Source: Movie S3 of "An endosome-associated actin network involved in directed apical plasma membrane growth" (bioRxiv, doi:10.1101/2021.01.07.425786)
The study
The authors film terminal cells of the Drosophila embryonic respiratory (tracheal) system. As each cell elongates, its apical plasma membrane grows inwards to form a subcellular tube, while the basal membrane extends filopodia at the growing tip. They test what late endosomes and the actin cytoskeleton do in this process.

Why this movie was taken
It follows membrane and actin together in a live embryo at high temporal resolution, with no perturbation mentioned. Both markers are expressed under btl-gal4. CD4::mIFP (cyan) is a transmembrane construct that labels plasma membrane and late endosomes ("CD4 vesicles"). Utrophin::GFP (Utr::GFP, shown in red) is the actin-binding domain of Utrophin fused to GFP and reports F-actin. After a title card there are three panels of the same field: merge (left), CD4::mIFP (middle), Utr::GFP (right). Clock in mm:ss, reading 10:30 in the last frame; frame interval not stated. Scale bar 5 µm.

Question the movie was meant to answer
How are the CD4::mIFP and Utr::GFP signals distributed in the terminal cell over time, and what spatial relationship, if any, do they have?

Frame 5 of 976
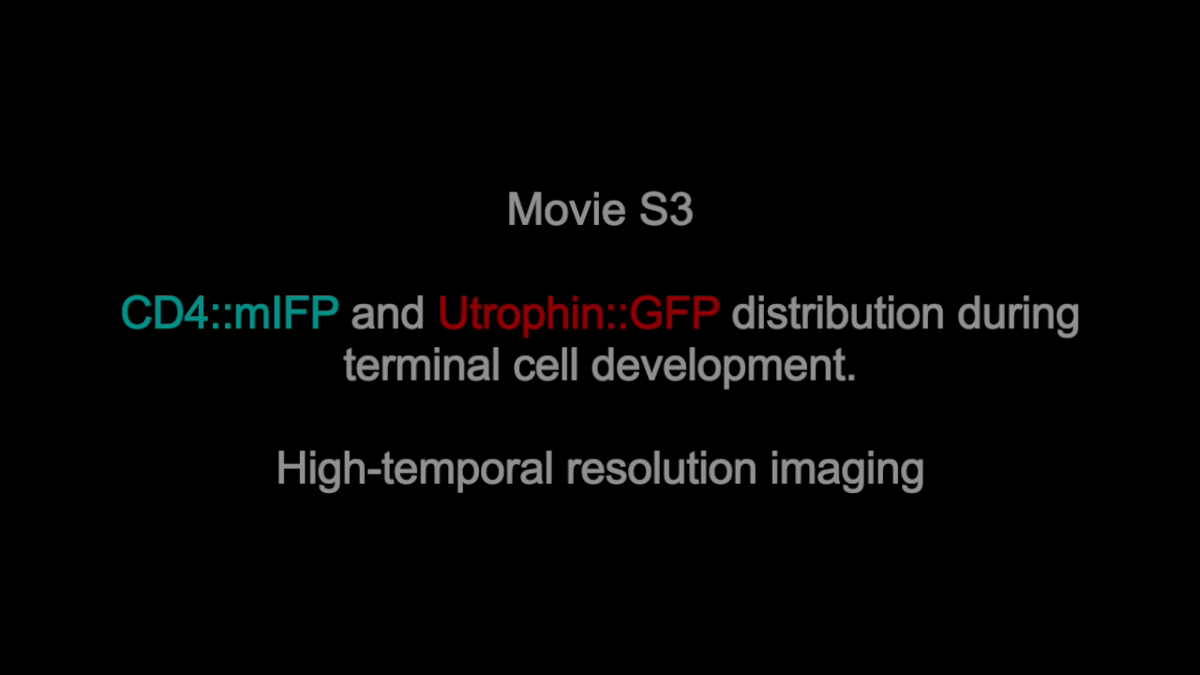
The system is a tracheal terminal cell, a single cell of the Drosophila embryo that elongates toward its target tissue and builds a gas-conducting tube inside its own cytoplasm. Its basal membrane faces the surrounding tissue and puts out actin-rich filopodia at the growing tip, while its apical membrane extends inward from the junction with the neighbouring stalk cell to form the subcellular tube. Both surfaces must expand together, so the cell has to supply and sort membrane to each. Earlier work on these cells indicates that late endosomes take part in this traffic, and that actin lies in the filopodia, along the basal cortex and around the tube, with a pool near the tip thought to help link tube growth to cell growth.

CD4::mIFP will report plasma membrane and late endosomes, and Utrophin::GFP will report F-actin, both in tracheal cells through btl-gal4. Fast imaging over minutes can test whether actin gathers at CD4 vesicles, and whether such contacts persist or come and go; proximity alone would not show what the actin does there. Only the title card is visible so far, so the cell's stage, shape and marker distribution cannot yet be judged.

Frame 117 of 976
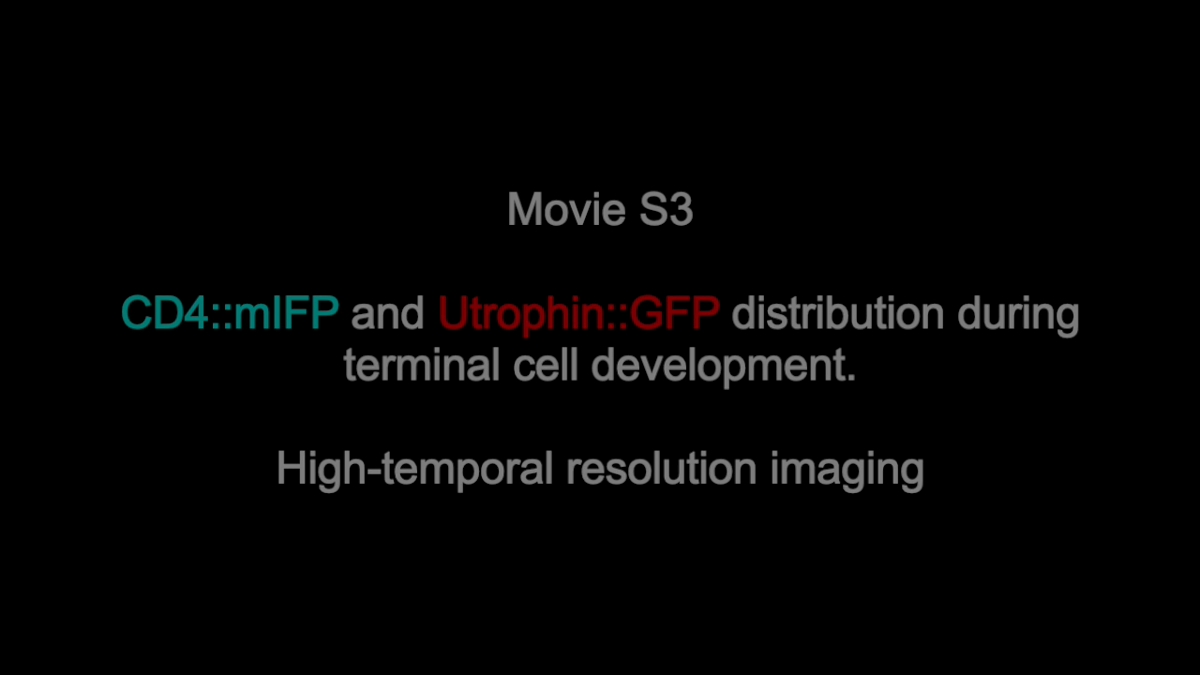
The terminal cell has not yet come into view; the title card still fills the frame, so this interval says nothing about membrane or actin behaviour, and the earlier expectations stand untested.

When the cell appears, one distinction will matter for reading it. CD4::mIFP sits in both the plasma membrane and late endosomes, so a bright CD4 spot could be a vesicle, a fold of basal membrane or the end of the tube seen in projection; a discrete body that moves within the cytoplasm would favour a vesicle. Likewise, Utrophin::GFP binds filaments already present, so a brighter patch would mean more F-actin locally, whether from new assembly or from filaments gathered there. Actin that appears at a CD4 vesicle and moves with it would be stronger evidence of association than a single overlap in the crowded growing tip.

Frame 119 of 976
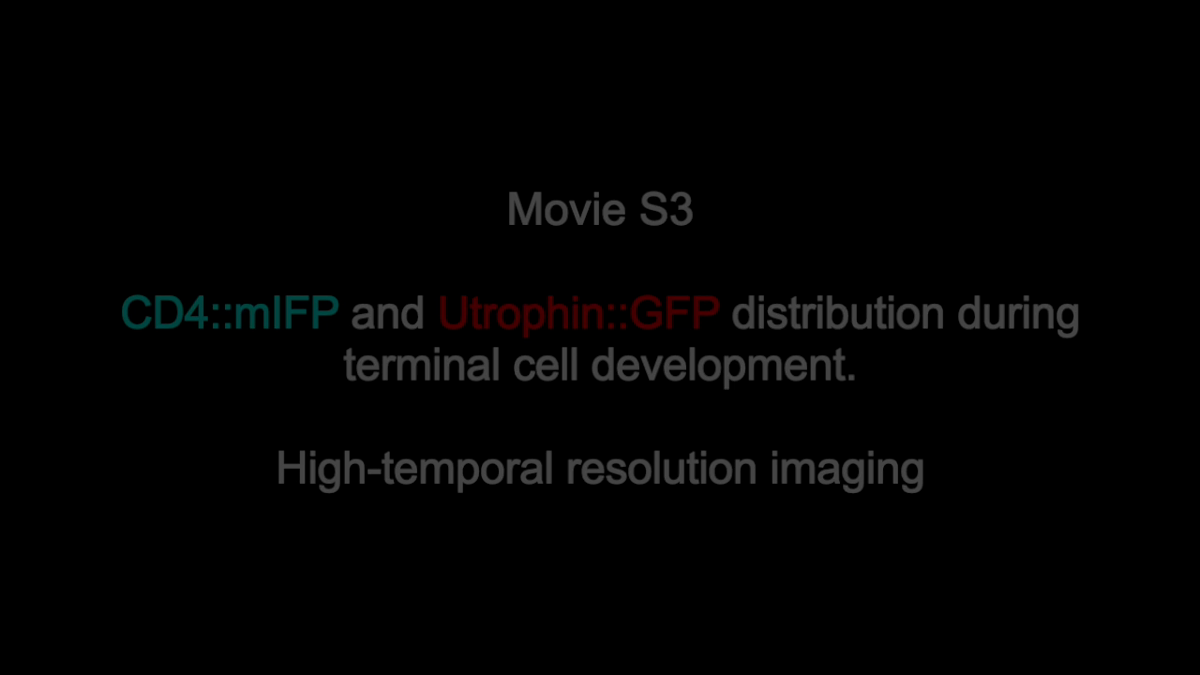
The terminal cell is still out of view, because the title card is only fading out, so this interval adds nothing about its membrane or F-actin and the earlier expectations remain untested.

When the cell appears, its basic layout should be settled first: which end carries the filopodia, and whether CD4::mIFP marks the tube as well as the basal outline. That axis would show whether any CD4 vesicles lie ahead of the tube, where both membrane domains are probably expanding, or back along the stalk. It would also help separate Utrophin::GFP at a vesicle from the F-actin expected at the basal cortex and around the tube, since in a cell only a few micrometres wide these pools can easily overlap in projection.

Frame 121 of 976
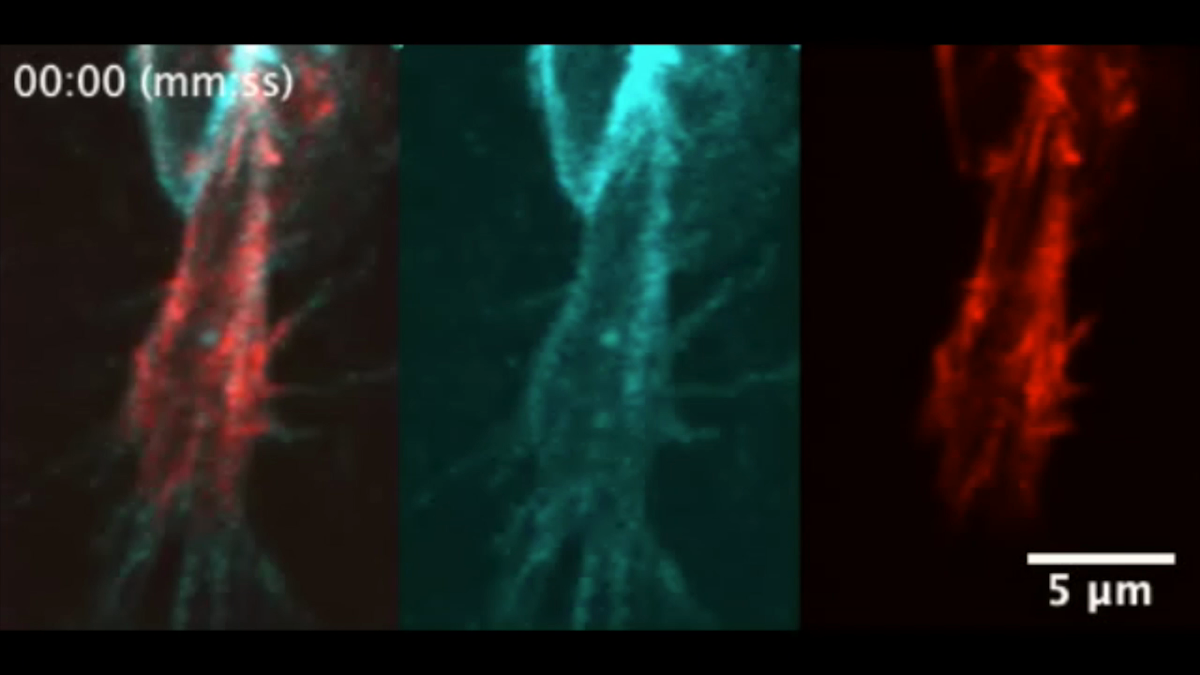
The terminal cell is now in view at 00:00, already elongated and polarised. Its growing end splays into a fan of CD4::mIFP-positive filopodia, more filopodia leave its sides, and its rear narrows toward CD4-bright membrane, probably where it meets the stalk. Utrophin::GFP concentrates in lengthwise streaks along both flanks, as expected for F-actin beneath the basal membrane, and in the bases of some side filopodia. It fades where the terminal fan begins, so those protrusions probably hold too few filaments, or too little probe, to detect here.

A discrete CD4 spot lies in the cytoplasm midway along the cell, with a fainter one nearer the tip; both are candidate late endosomes. Actin lies beside the brighter spot but does not clearly enclose it, and one time point cannot show association. The tube is not resolved: the thicker CD4 and actin band along one flank could include it, or be basal cortex alone.

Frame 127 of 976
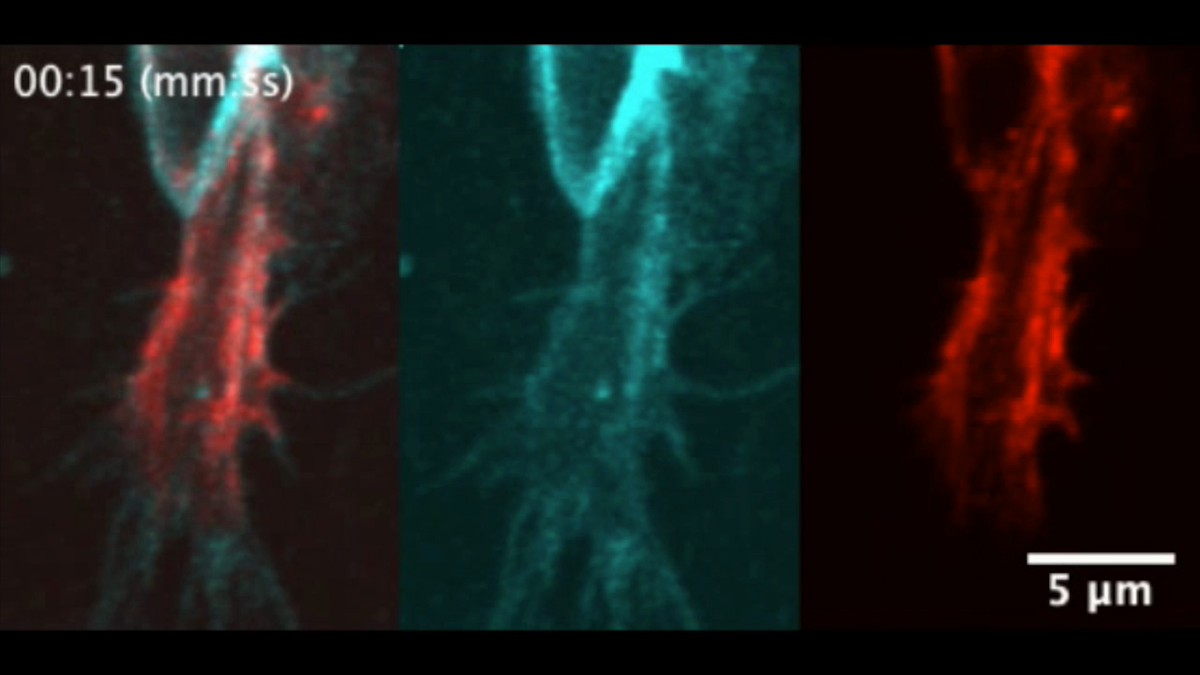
The terminal cell is probably carrying a late endosome toward its growing end. The bright mid-cell CD4 spot is gone from its first position by 00:07, and a single spot lies about 1.5 µm tipward, then shifts only slightly by 00:15. If this is the same body, it moved at roughly 0.2 µm/s and then slowed, which suggests motor-driven transport. With about 7 s between images, the fainter distal spot could instead have moved back or fused with it. At 00:15 a short Utrophin::GFP band reaches inward from the flank just tipward of the spot, without enclosing it.

The basal cortex remodels within seconds: a small F-actin spike appears on the flank nearer the rear and broadens, while another flank spike shortens. Within the thicker flank, CD4 and F-actin now resolve as paired parallel lines, making the tube a stronger candidate there, though tube wall beside basal cortex could look similar.

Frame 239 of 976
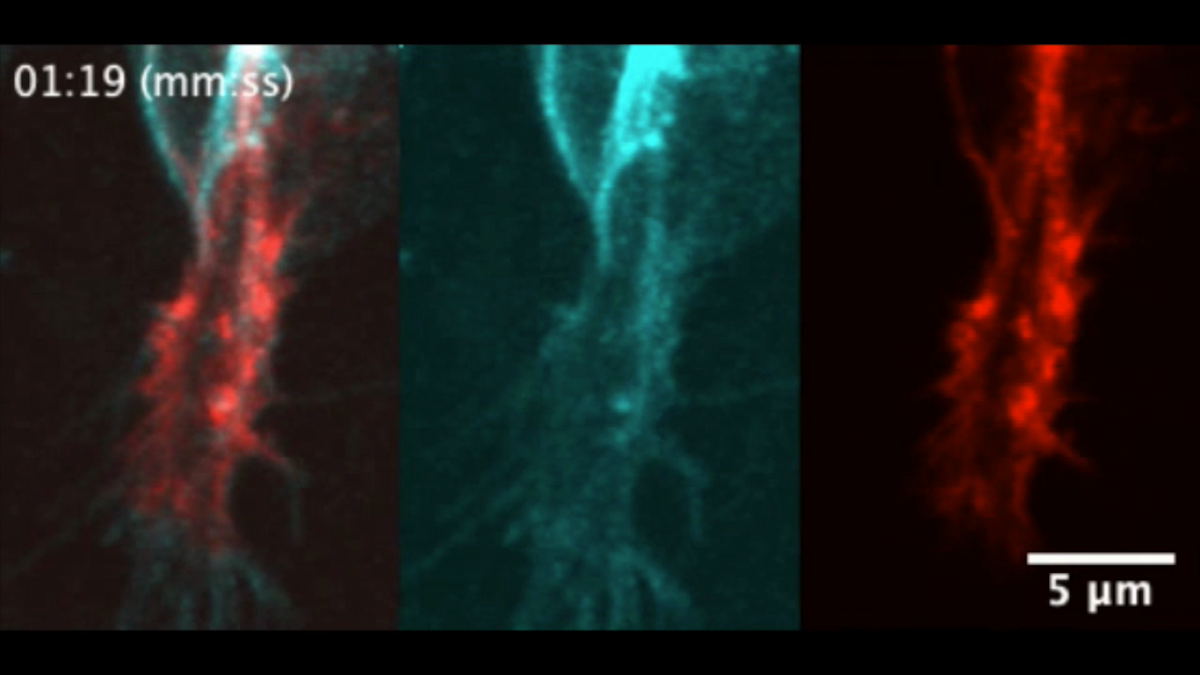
The terminal cell now gathers F-actin at a late endosome candidate. The CD4 spot followed earlier drifts less than about 1 µm net over these 64 s, toward the thicker flank, so it is held or confined rather than carried steadily tipward. At 00:55, where the authors mark it with an asterisk, Utrophin::GFP lies beside it without a distinct focus on it, and this is still so at 01:03. By 01:11 an F-actin arc bends in from the thicker flank around the tipward side of the spot, and by 01:19 a compact, bright patch overlaps it. The patch therefore forms within about 16 s and starts out continuous with flank actin. New assembly at the endosome could do this, but so could filaments of the cortex or tube bending inward, or overlap in projection. Whether the patch moves with the spot will help decide.

F-actin elsewhere is also reorganising: smooth streaks along both flanks break into puncta. One persists in the cytoplasm from 00:31 with no clear CD4 spot, so actin foci do not all mark CD4 vesicles. Near the tip, a curved side filopodium now stands away from the cell body, showing continued basal membrane remodelling.

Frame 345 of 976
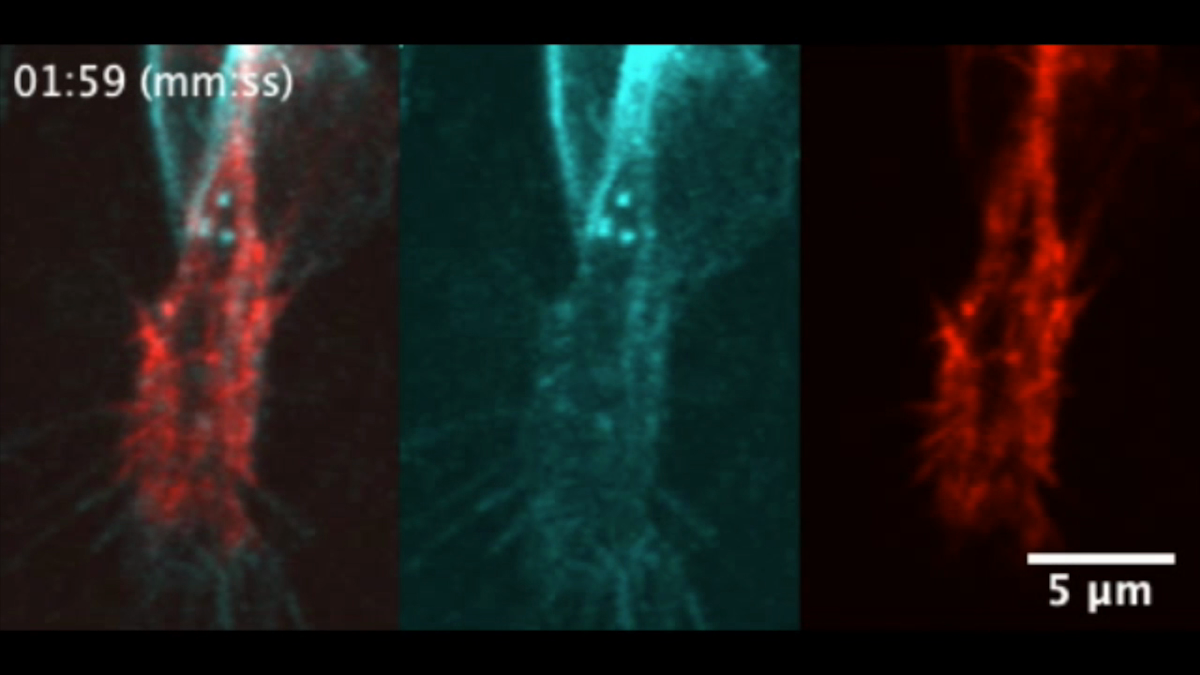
The terminal cell's F-actin patch at the followed CD4 spot proves short-lived. At 01:19, where the authors mark it again, Utrophin::GFP overlaps the spot and seems to curve partly around it. By 01:27 the spot has shifted about 1 µm rearward while the patch stays put, just tipward of it, and by 01:35 the patch has dispersed. Brief assembly that pushes or releases a late endosome would fit, but so would a cortical or tube-associated patch that the vesicle happened to leave. By 01:59 only a fainter spot remains, further tipward, possibly the same body.

At the rear, bright CD4 bodies beside the stalk-end membrane advance roughly 1.5–2 µm between 01:35 and 01:59, and three now stand clear in the cytoplasm. They are probably late endosomes entering the cell body. They lie in an actin-poor gap, so CD4 vesicles need not carry detectable F-actin, even when moving. The curved side filopodium is gone by 01:35, and straighter ones extend nearby.

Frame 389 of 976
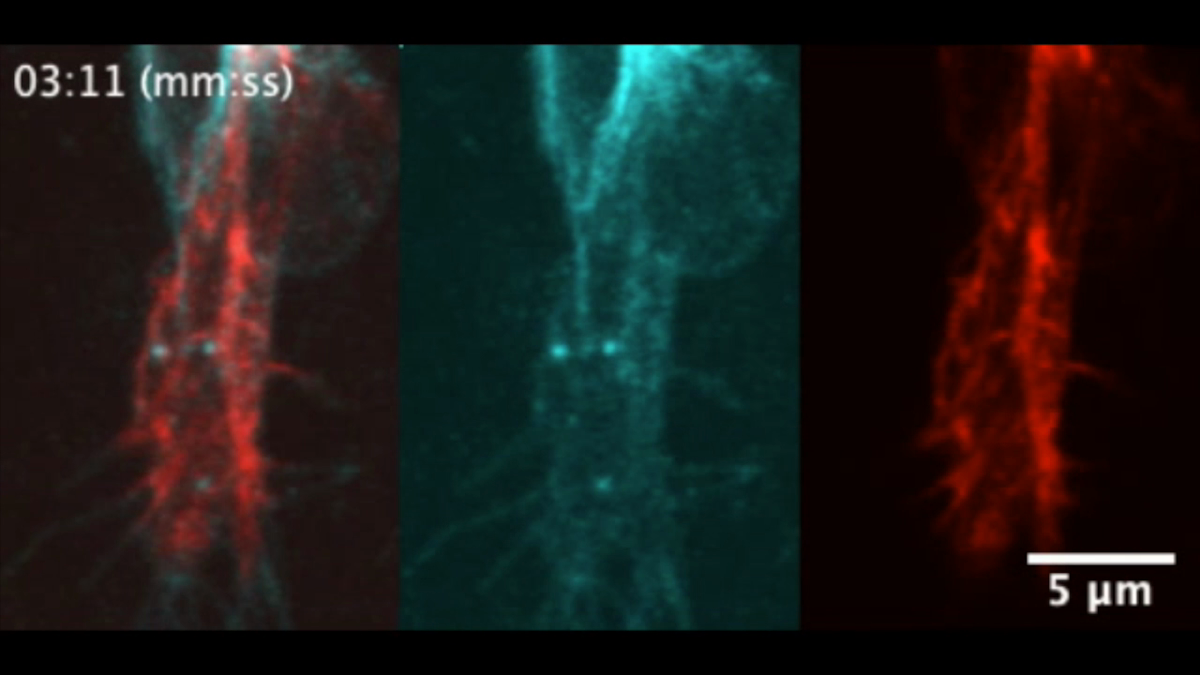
The terminal cell is carrying the cluster of late endosome candidates out of the actin-poor rear and into the actin-rich cell body. Between 02:07 and 03:11 these CD4 spots advance roughly 4 µm, often near 0.1 µm/s but unevenly and with short slips back, ending as two bright bodies side by side. Three were still distinct at 03:03, one of them dimmer and at the end of a CD4 line, so it probably fused, joined that membrane or left focus. The fainter distal spot creeps only about 2 µm tipward.

One endosome overlaps a bright Utrophin::GFP patch at the flank at 02:39. By 02:47 it lies about 1.1 µm further on while the patch has not moved, and by 02:55 the patch has faded. As in the earlier brief overlap, the vesicle leaves and the F-actin stays. The patch was already there at 02:31, before the bright endosome arrived, so passage through cortical actin fits better here than actin assembled by that endosome. At 03:11 a thin arched F-actin strand lies at the more central spot.

The fine CD4 line now extends from the stalk-end membrane as far as the bodies, possibly tube or folded membrane. Along the thicker flank, F-actin consolidates into a more continuous cable, while one flank spike lengthens into an actin-containing filopodium.

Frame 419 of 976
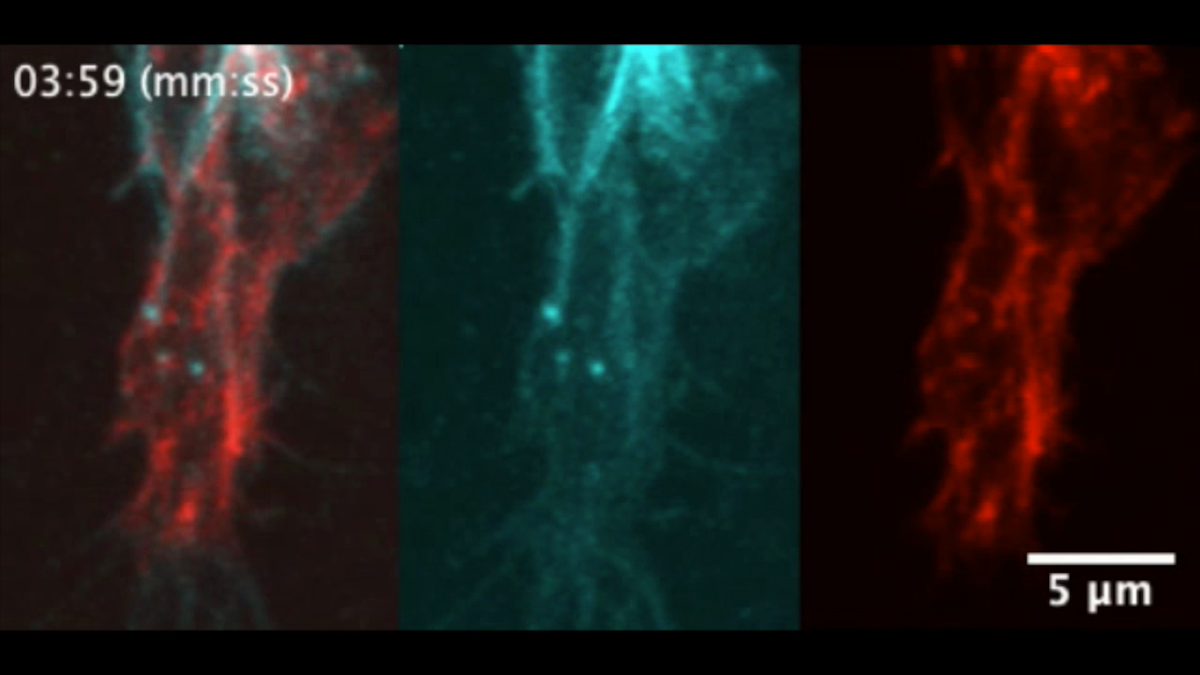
The terminal cell moves its late endosome candidates in both directions, so traffic is not a steady run toward the tip. The two side-by-side CD4 bodies separate: the flank one is about 1.5 µm rearward by 03:27, if it is the same body, then stays near there, while the central one moves roughly 1 µm tipward by 03:43. The fine CD4 line from the stalk end reaches the flank body, so that body may be tethered to, or part of, this membrane rather than a free vesicle.

F-actin association varies. Frayed filaments lie near the flank body at 03:35–03:43, yet the central body has no persistent patch. At 03:59 a fainter CD4 spot overlaps an F-actin punctum. Near the tip, an F-actin focus persists from 03:27, after the adjacent distal CD4 spot has faded, consistent with the known tip pool.

By 03:59 the thinner flank is punctate and the rear bulge joins the cell outline; a focal shift could contribute to both.

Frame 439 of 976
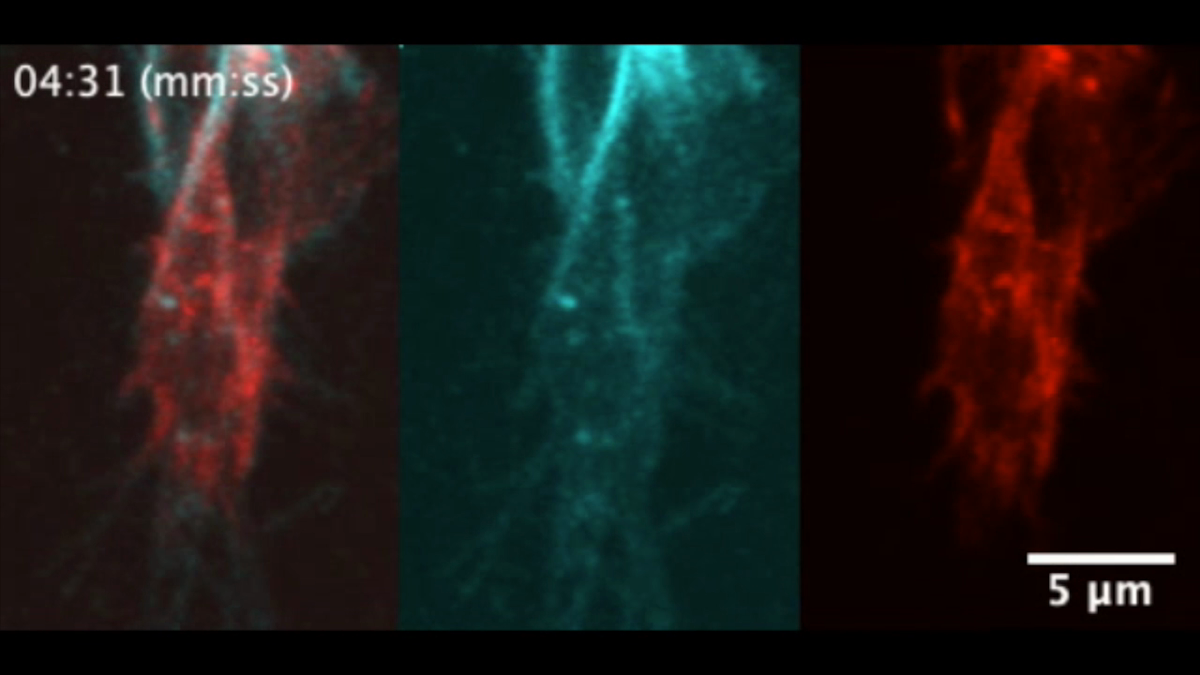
The terminal cell keeps sending one late endosome candidate tipward while holding another in place. The central CD4 spot advances about 1.4 µm by 04:07, pauses through 04:15, then dims; by 04:31 two weaker spots lie about 1 µm further on, and with a second faint spot already nearby, which is which is uncertain. The flank body moves little. By 04:15 the fine CD4 line ends almost 2 µm behind it; the line's end then advances at roughly 0.1 µm/s, through 04:23, and is alongside the body at 04:31. A thin basal protrusion growing past the body explains this better than my suggestion that the body is part of that membrane, although a tether is not excluded.

F-actin shifts from long tracks to short bundles. The thicker-flank cable bows and loses its even brightness, although its CD4 line remains, and oblique rods appear in the mid-body by 04:15–04:23, some close to the flank body but none tightly enclosing it. The advancing spot crosses a comparatively actin-poor area, so its movement needs no detectable actin coat. The tip focus has also dispersed, and the F-actin front has drawn back by about 1 µm since 03:59, suggesting that this pool turns over and the tip can briefly retreat.

